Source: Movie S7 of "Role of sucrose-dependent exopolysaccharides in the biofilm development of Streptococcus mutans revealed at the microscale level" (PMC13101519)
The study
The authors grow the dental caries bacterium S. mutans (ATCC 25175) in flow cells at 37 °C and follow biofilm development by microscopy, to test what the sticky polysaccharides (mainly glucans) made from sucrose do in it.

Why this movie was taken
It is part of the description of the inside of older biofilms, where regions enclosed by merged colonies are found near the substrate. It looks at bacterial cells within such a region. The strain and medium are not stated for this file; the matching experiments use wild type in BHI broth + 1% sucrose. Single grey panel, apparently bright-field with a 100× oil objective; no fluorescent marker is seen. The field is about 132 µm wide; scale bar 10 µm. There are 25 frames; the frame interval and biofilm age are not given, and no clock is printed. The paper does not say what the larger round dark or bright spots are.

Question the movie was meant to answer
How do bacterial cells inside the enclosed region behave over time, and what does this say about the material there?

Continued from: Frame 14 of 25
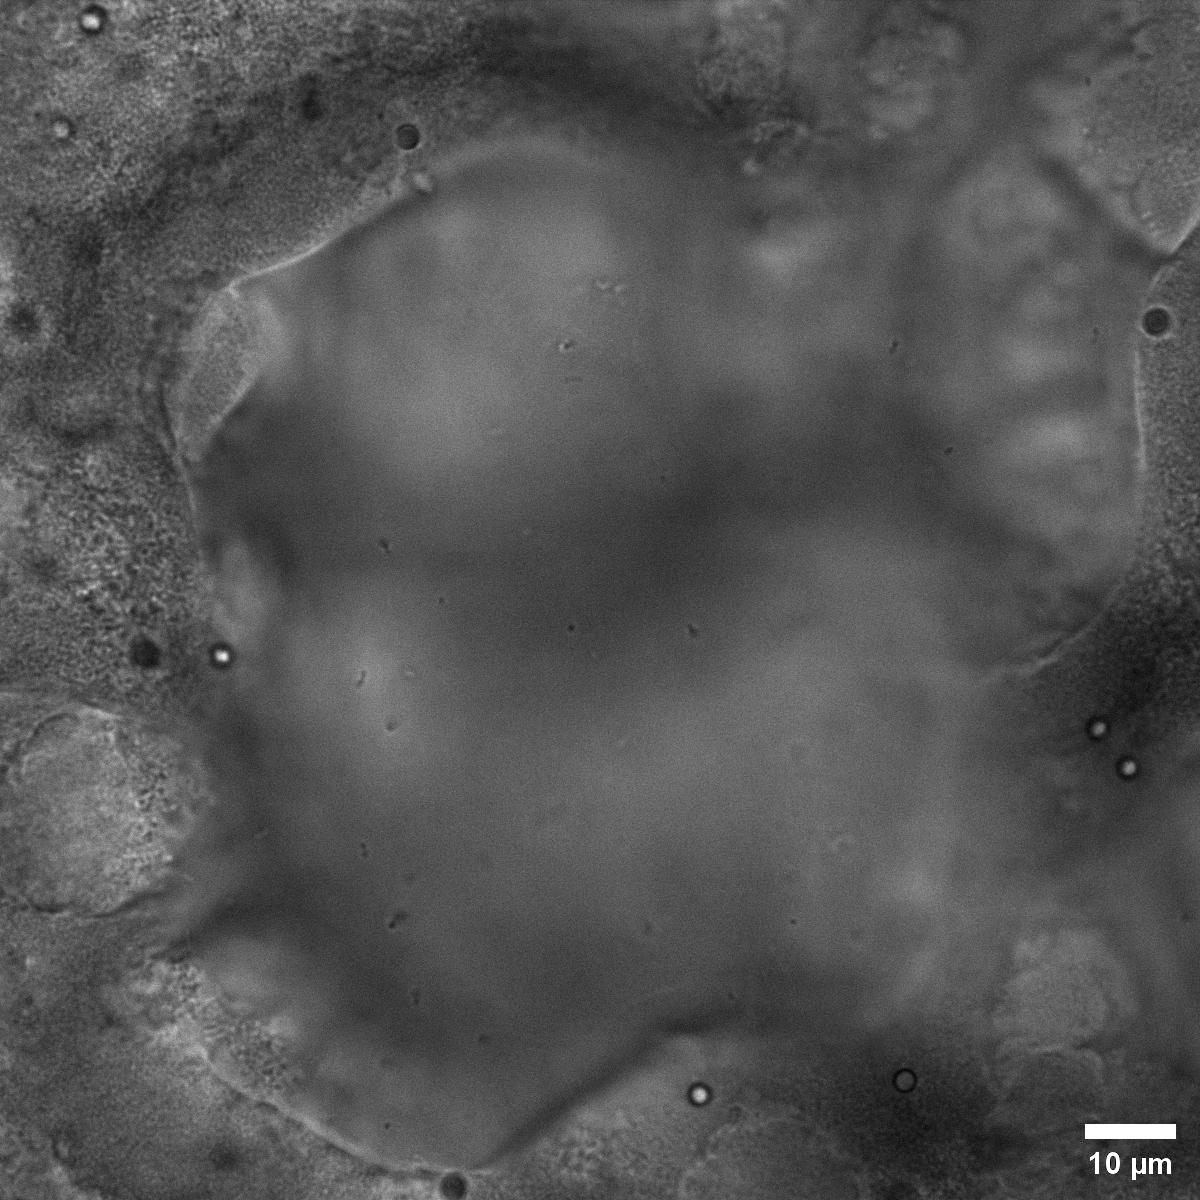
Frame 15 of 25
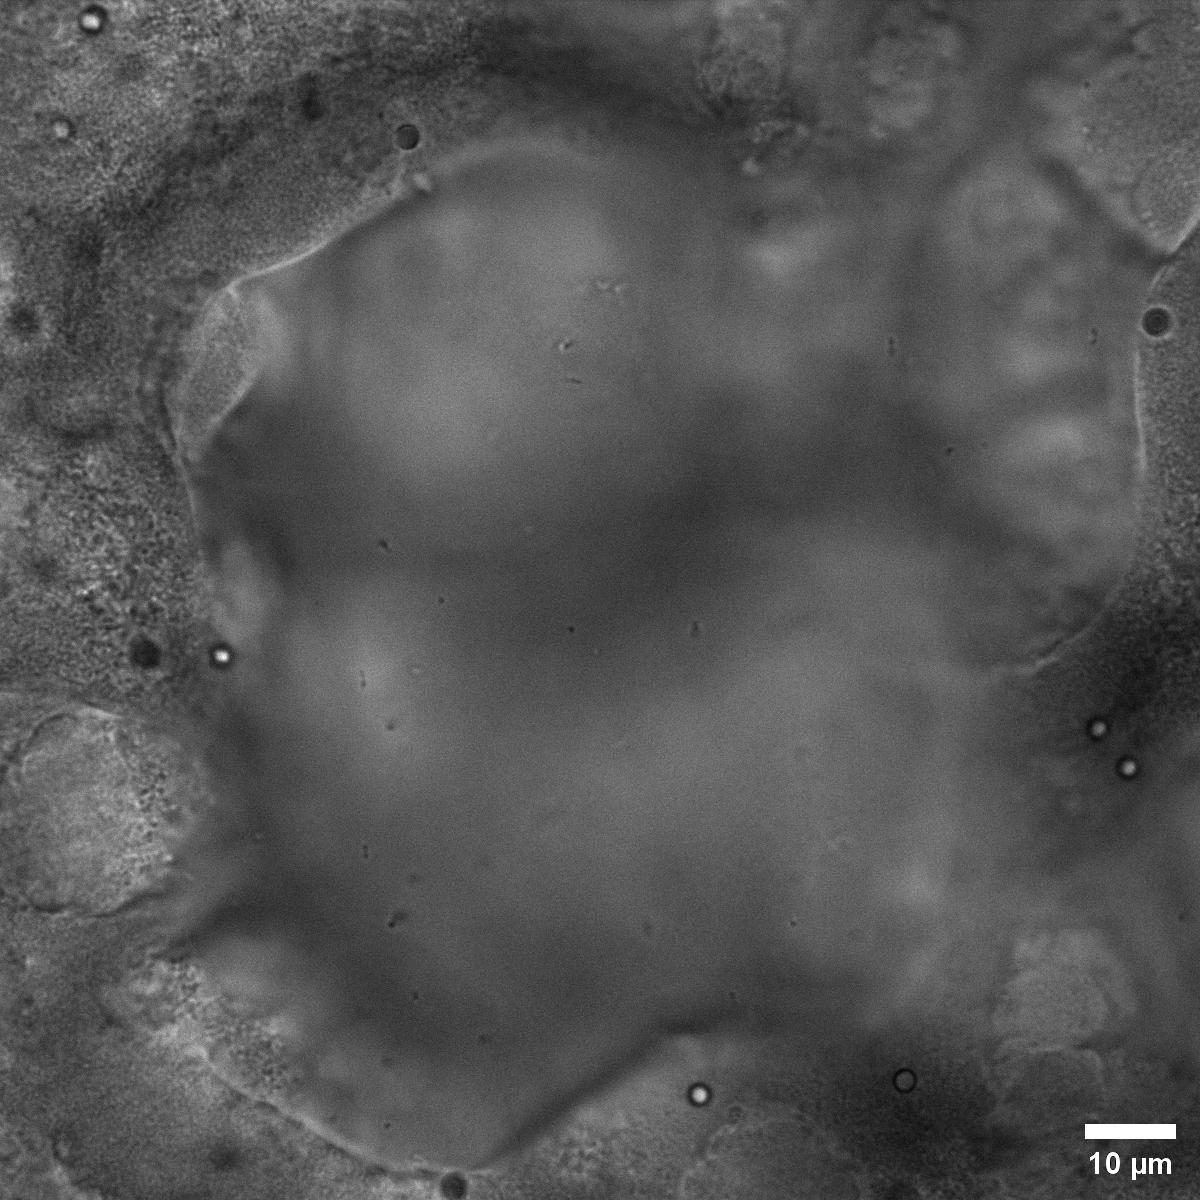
The cocci in the pocket turned conspicuously in this interval. In the left half, an oblique elongated pair has swung roughly 20–30° and looks slimmer, with its centre displaced by about 0.4 µm. A cell right of centre has likewise rotated within about 0.4 µm, and a cell in the upper right, already elongated, now shows two clear lobes standing steeply. An elongated body near the lower wall did the reverse and became a dot. Several of these pairs now point the same way, but the row beneath the upper pair, which has sharpened again, lies nearly at right angles to them, so alignment by a shared flow is unlikely.

The upper pair, lower-left cluster and colony margins did not move, as expected of attached cells.

Turning by tens of degrees together with a few tenths of a micrometre of travel is what a freely diffusing pair of cocci should show, so the rotation needs no cage and gives no sign of one. No division is evident.

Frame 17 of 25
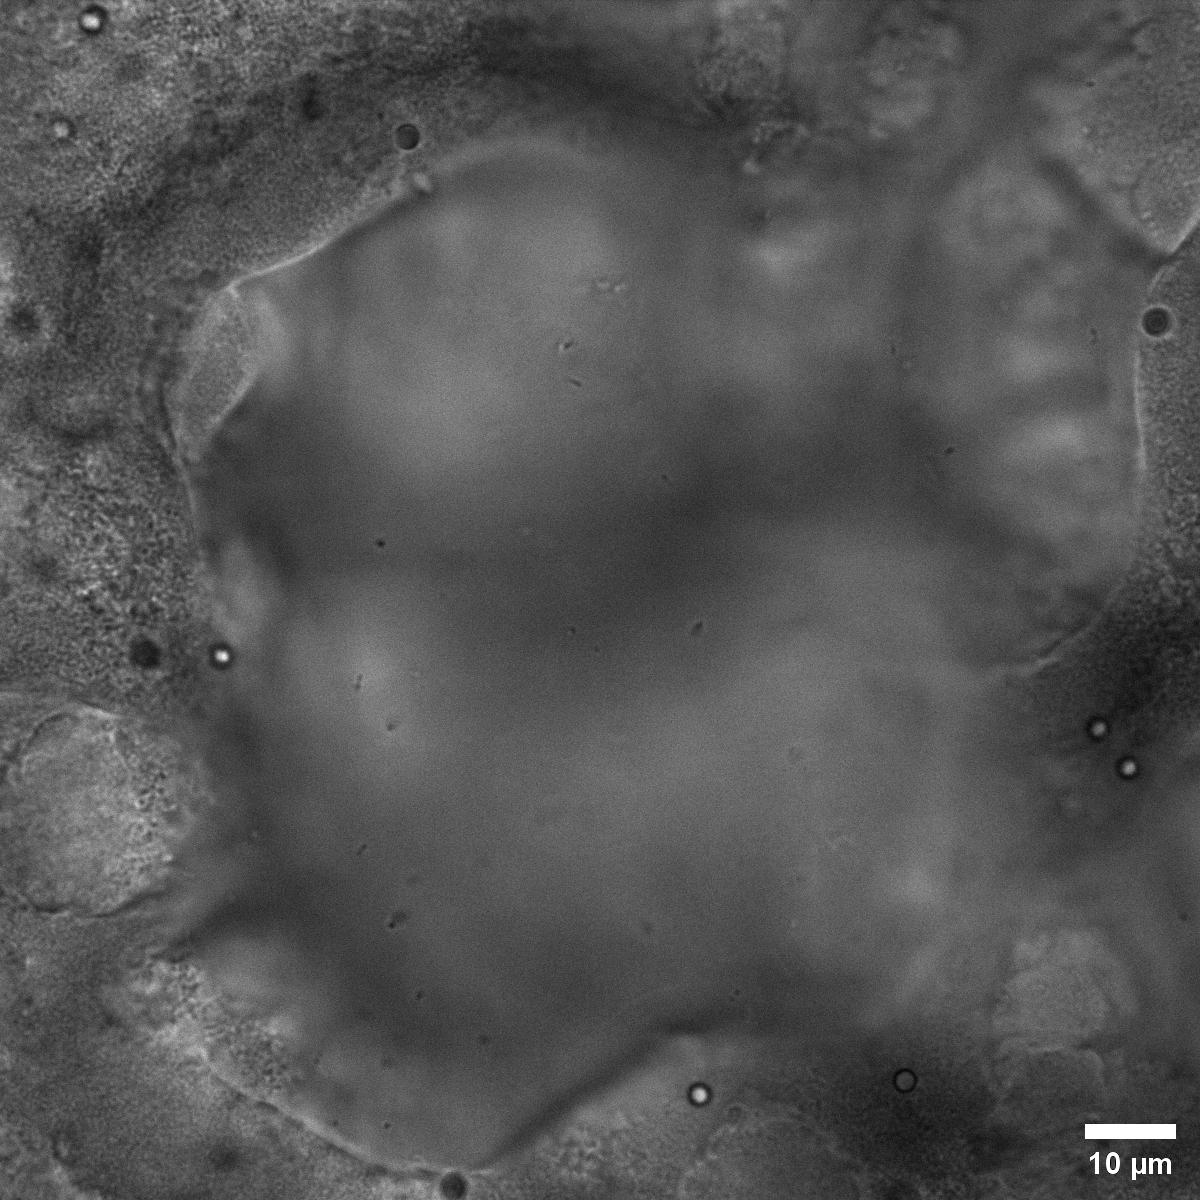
The cocci in the pocket are still turning and moving in depth, and several rotations progressed steadily over these two intervals. The row beneath the upper pair has tilted from nearly level to oblique, and the elongated cell right of centre has swung the other way. In the left half, the isolated oblique pair has become a compact dot, probably by tipping upright, while the speck below it has nearly left focus. The dark dot near the centre has dimmed almost in place and another cell near it has darkened, so depth changes remain individual.

Sideways motion in the left half is mixed. The isolated coccus, the pair below it and the body above the lower-left cluster have moved about 0.3–0.7 µm toward the left wall, whereas the fading speck and a cell near the lower wall have moved about 0.2–0.4 µm the other way. Neighbours going in opposite directions argue against a common current or creep of the whole material there.

Independent turning and stepping fits thermal motion in a fluid. No division is evident.

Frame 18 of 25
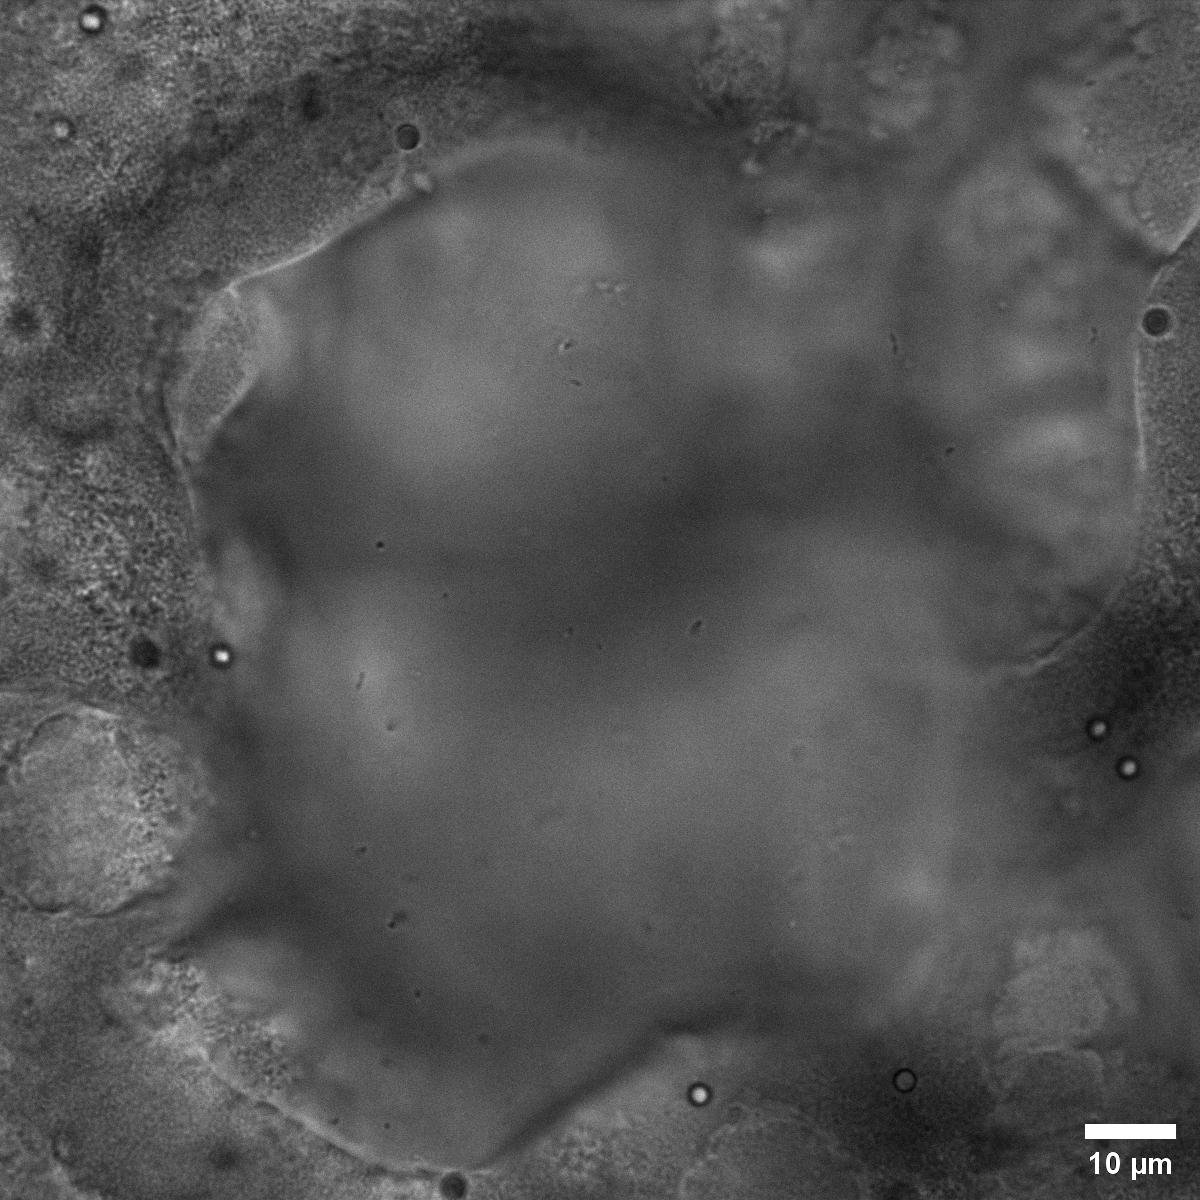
The cocci in the pocket are again tipping and bobbing, with small steps. The isolated coccus in the left half stays within about 0.2 µm and the two-lobed pair below it within about 0.2–0.4 µm, so neither continues its recent shift toward the left wall.

Rotations go on individually. The row beneath the upper pair keeps its oblique tilt but looks shorter and thicker, probably because it has tipped out of the focal plane. The oblique pair above the lower-left cluster has swung toward level, while a short body in the upper right of the pocket has lengthened into a clear two-lobed pair, as expected of pairs tipping relative to the plane of focus. The speck lost below the isolated coccus has probably returned.

Two central cells moved about 0.2–0.35 µm. With cells turning in different senses and crossing focus one by one, nothing drives them together; thermal motion in a fluid remains the simplest reading.

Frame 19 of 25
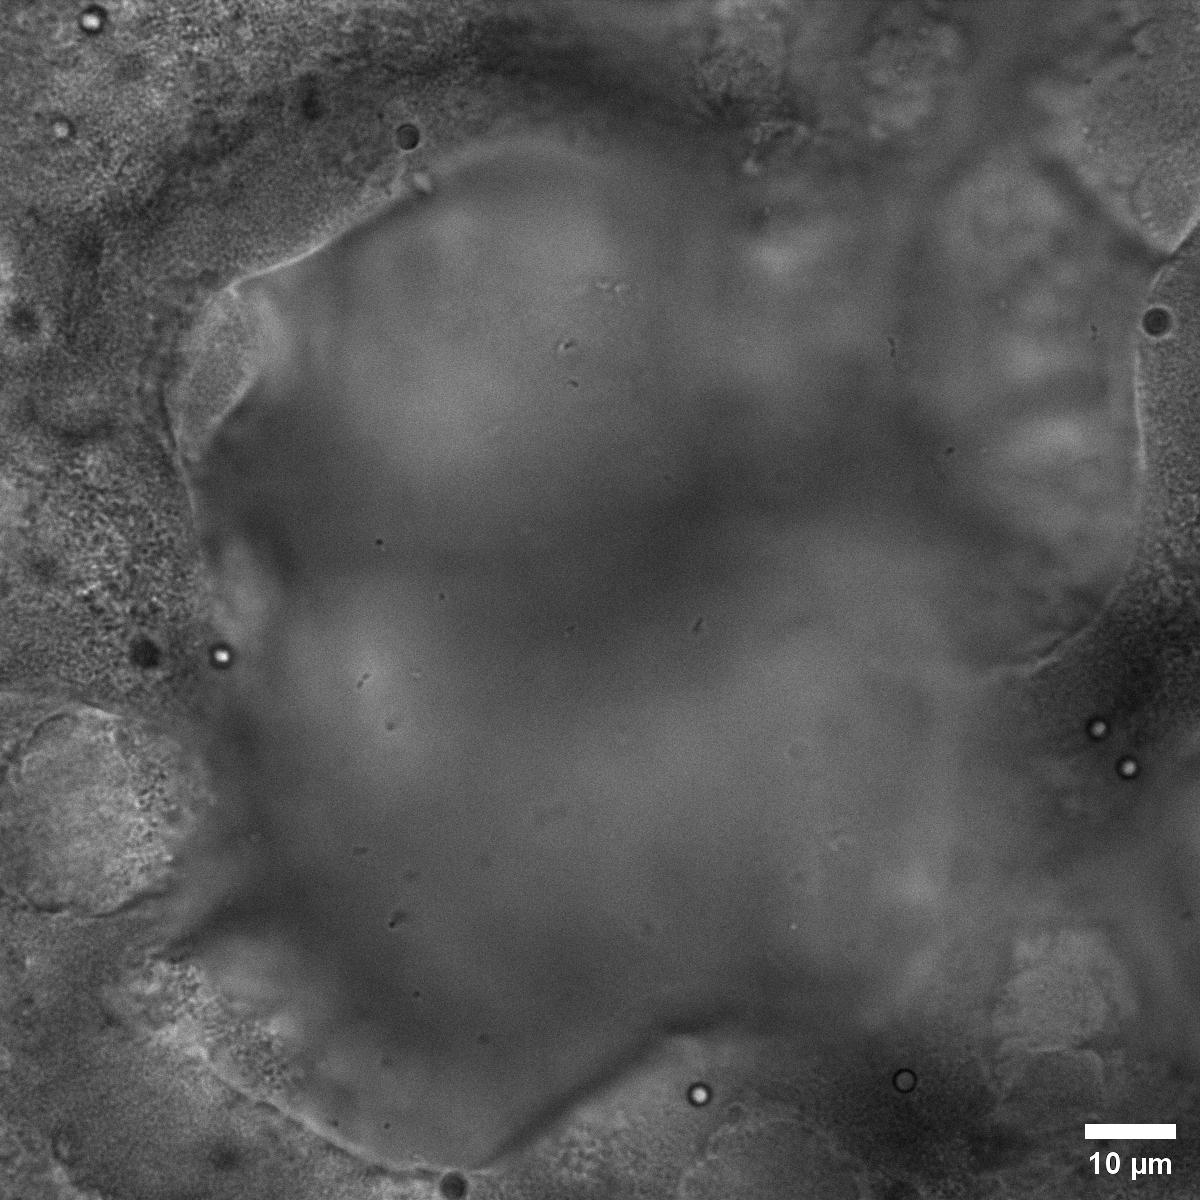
The cocci in the pocket are still reorienting independently. The pair above the lower-left cluster has completed its swing and now lies nearly level, within about 0.2 µm, so rotation explains its changing outline better than division. The two-lobed pair in the left half has turned by roughly 25–35° while moving no more than about 0.2 µm, and the cell right of centre looks slimmer and slightly steeper on nearly the same spot. One small central speck has left focus, and the upper pair and colony margins have not moved.

For a micrometre-sized pair diffusing freely, a turn of about 30° would normally come with only a few tenths of a micrometre of travel, so strong rotation with little translation does not indicate a cage. The accumulated positions are more telling: the isolated coccus, two central cells and another in the left half now lie about 1.4–2 µm from where they started. Cells held in tight elastic cages would not keep moving away like this.

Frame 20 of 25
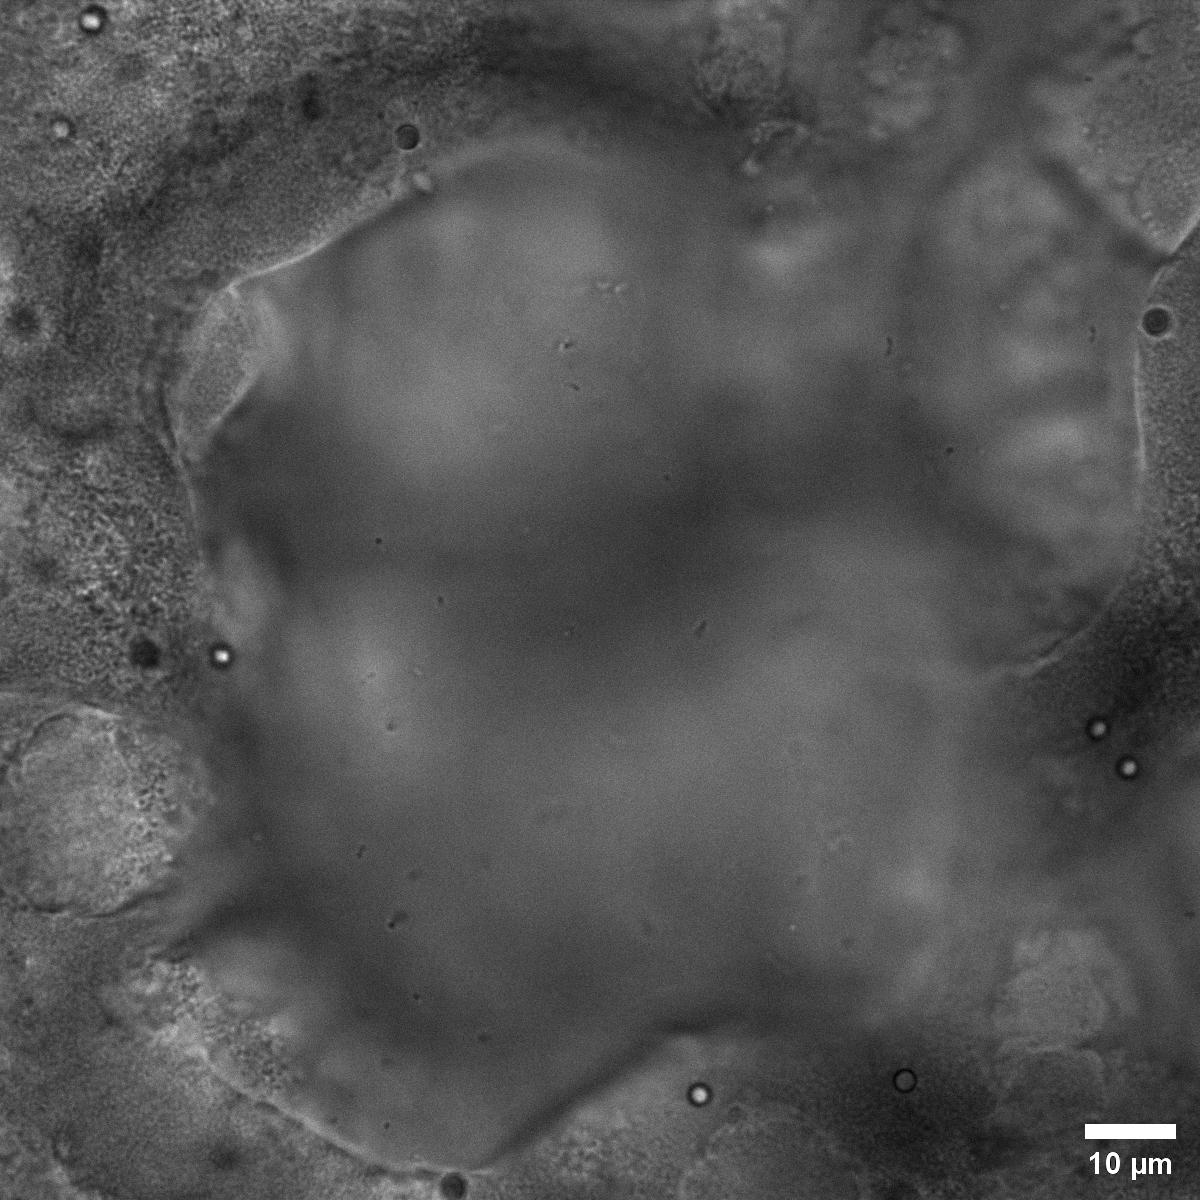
The cocci in the pocket are still tumbling and crossing the focal plane one by one. The pair in the left half that had just turned has almost faded from view. Its faint remnant lies roughly 0.5–0.8 µm from its old centre, though dimming makes that distance uncertain; because its neighbours stay sharp, it has probably moved in depth. The cell above the lower-left cluster, nearly level before, is now steeply oblique on almost the same spot, a turn of about 60° in one interval.

A central speck and one in the lower right have sharpened, while another near the lower wall has dimmed. The cell right of centre shifts by about 0.45 µm, but the isolated coccus in the left half hardly moves; unequal steps among free cells argue against flow, whereas the upper pair and the margins are attached and cannot report it.

Such a large turn in one interval shows that little resists rotation. Together with the free cells' accumulated wandering, this suits a fluid rather than a network gripping the cells.

